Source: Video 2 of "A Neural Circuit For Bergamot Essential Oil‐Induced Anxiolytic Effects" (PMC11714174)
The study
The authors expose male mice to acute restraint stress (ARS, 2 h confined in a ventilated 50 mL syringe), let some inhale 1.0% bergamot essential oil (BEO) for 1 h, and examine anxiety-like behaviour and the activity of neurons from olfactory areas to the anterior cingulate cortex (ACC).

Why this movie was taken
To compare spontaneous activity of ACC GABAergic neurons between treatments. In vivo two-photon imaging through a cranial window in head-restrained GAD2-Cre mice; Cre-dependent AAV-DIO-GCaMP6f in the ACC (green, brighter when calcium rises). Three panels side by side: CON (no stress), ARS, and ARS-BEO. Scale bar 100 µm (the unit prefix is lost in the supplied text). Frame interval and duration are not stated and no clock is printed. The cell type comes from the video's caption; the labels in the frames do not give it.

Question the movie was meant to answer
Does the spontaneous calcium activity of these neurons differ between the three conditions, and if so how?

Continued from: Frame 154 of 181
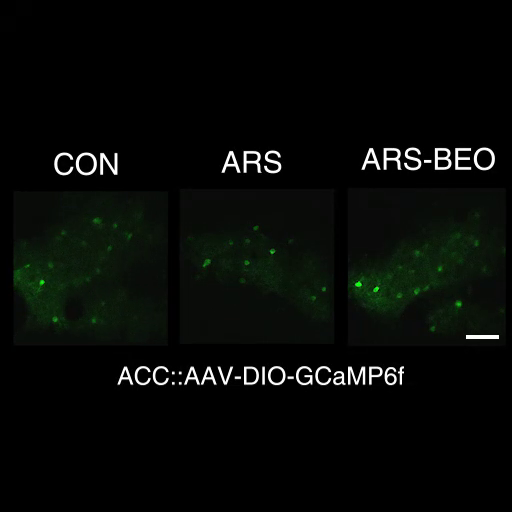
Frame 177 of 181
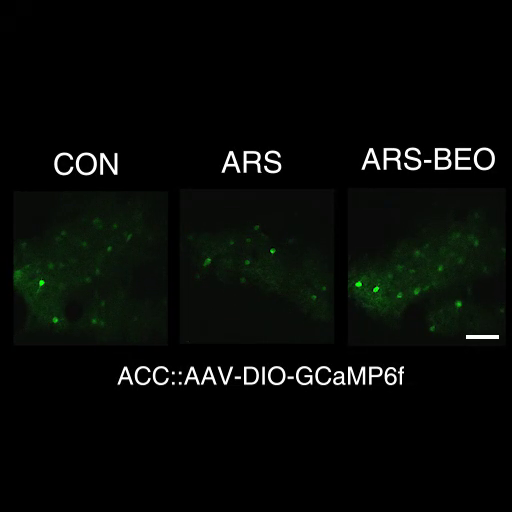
In the control animal, the bright GABAergic neuron brightens over several steps, and its processes fill with signal until it looks multipolar, then most fade by the current frame. A burst of spikes probably carried calcium into the dendrites, and neuropil calcium rises and falls modestly alongside. But midway the soma nearly vanishes for a single frame, while the left-edge glow and a soma above it brighten, and it returns at its brightest in the next. Calcium clearance would not reverse so abruptly, so the plane must have jumped, and some of this cell's changes are focal even with almost no sideways shift.

In ARS, a fourth group event is brief: the left and central somata rise first, then the lower central, far-right and upper-right somata flare with neuropil, and most decay within a step or two. The upper-right soma remains bright at the end.

In the bergamot-exposed animal, neuropil calcium and lower-edge and mid-band somata jump together about ten frames before the end, then subside within three or four. The soma beside the brightest cell dips slightly during this wave and brightens as it ends, again out of step with its neighbours. One field per condition cannot establish a treatment effect.

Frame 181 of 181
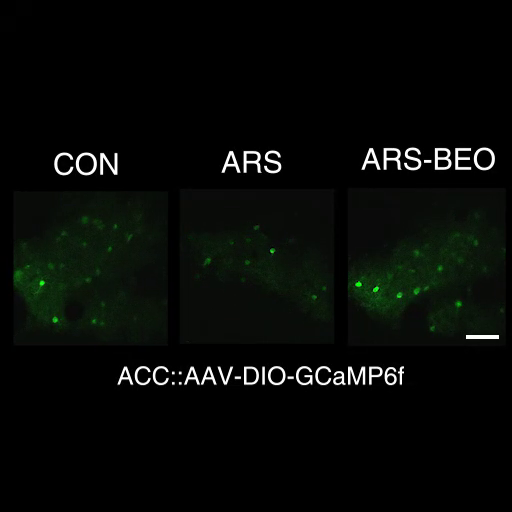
In the control animal, the bright GABAergic neuron changes little. Neuropil calcium dips slightly, rises around the cell and eases, and its short process regains a few fine branches. Weak renewed drive could explain this, but some upper-right somata sharpen or shrink, so a small depth change may add to it.

In ARS, no new group event forms. The left soma softens, the far-right and lower central somata stay near their low levels, and the upper-right soma stays bright, probably still firing or strongly labelled.

In the bergamot-exposed animal, a second lower-edge soma flickers up to its highest level in the movie, its neighbour on that edge gains modestly, and the soma beside the brightest cell stays strong. The neuropil hardly rises, so these cells are probably firing on local input rather than in a shared wave.

Across the movie, ARS shows fewer shared events, some of them long and with large changes relative to each cell's dim resting signal. ARS-BEO shows more frequent, briefer waves on a brighter neuropil. Firing rate cannot be ranked from that contrast, because it depends on whether frequency or size is counted and on unknown expression.

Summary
GABAergic neurons of the anterior cingulate cortex restrain neighbouring cells; GCaMP6f reports their calcium, which rises with spiking and falls as pumps clear it. No clock is given, so times are frame numbers. In ARS-BEO, neuropil and somata rose together in seven brief events, around frames 6–9, 20–24, 35–40, 50–53, 68–72, 107–110 and 167–169. Neuropil calcium usually peaked first and fell before the somata, suggesting that shared drive ended while cell bodies still fired or cleared calcium. In ARS, mostly isolated firing gave way to four group events, around 40–46, 89–107, 138–145 and 161–164, with staggered somata. In CON, the glow and many cells rose for long stretches (27–32, 35–50, 109–130), the last two overlapping displacement of the tissue, so firing and focus cannot be separated. The bright neuron's dendrites filled most convincingly at 82–83 and 109–110. Its changes at 168–175 include a one-frame disappearance that only a jump of plane explains.

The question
The movie shows a difference in pattern between ARS and ARS-BEO but does not rank their firing. ARS-BEO has more shared events (seven against four), each only about two to five frames wide, on a brighter neuropil. ARS events are fewer and uneven in length, one holding for about 17 frames. Above background, neuropil rises by about 40–90% in ARS events and 30–100% in ARS-BEO events. The typical soma's largest rise is two to three times its resting signal in ARS, even without the displaced period, and about 1.2 times in ARS-BEO. Clear rises per soma are similar in all three fields, about five. A dim resting signal inflates relative changes and strong expression inflates absolute ones, so neither settles the matter. The movie alone therefore does not show greater inhibitory activity after bergamot, nor exclude it. CON cannot be ranked because focal drift mimics firing, so the effect of stress itself stays unresolved. Motion-corrected per-cell traces from several animals are needed.

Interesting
1. In ARS-BEO, neuropil calcium rises before or with the somata and falls first (frames 6–11, 20–26, 50–56, 107–112), whereas in ARS some somata fire at 82–83, well before the neuropil jump at 89. Input may reach these networks differently. Confidence is moderate for the lag, low for the contrast. Faster imaging with soma-targeted and axon-targeted GCaMP would test it.

2. Some ARS-BEO cells run late. The soma beside the brightest cell peaks one to three frames after the neuropil in the first five events, stays bright after 69, and brightens as the 167–169 wave ends, but joins the 108 wave on time. The central soma lags at 24 and 110–111. They may be different interneuron subtypes, or be released from inhibition by other GABAergic cells. Confidence is moderate for the timing, low for the cause. Subtype labelling after imaging and paired recordings could separate these.

3. Two ARS group events include tissue shifts, of about 6 µm at frame 44 and 6–11 µm through 91–105. Both events start before the large shift (40 and 89), and those at 138 and 161 have almost none. Arousal or movement may drive these neurons, with focus adding to the apparent size. In mouse visual cortex many VIP and parvalbumin interneurons respond to running (PMC5030095), and running also moves the imaged plane (PMC7318612). Confidence is moderate that the events are neural, low for the link to movement. Recording pupil and body movement, with a calcium-insensitive red marker, would distinguish them.

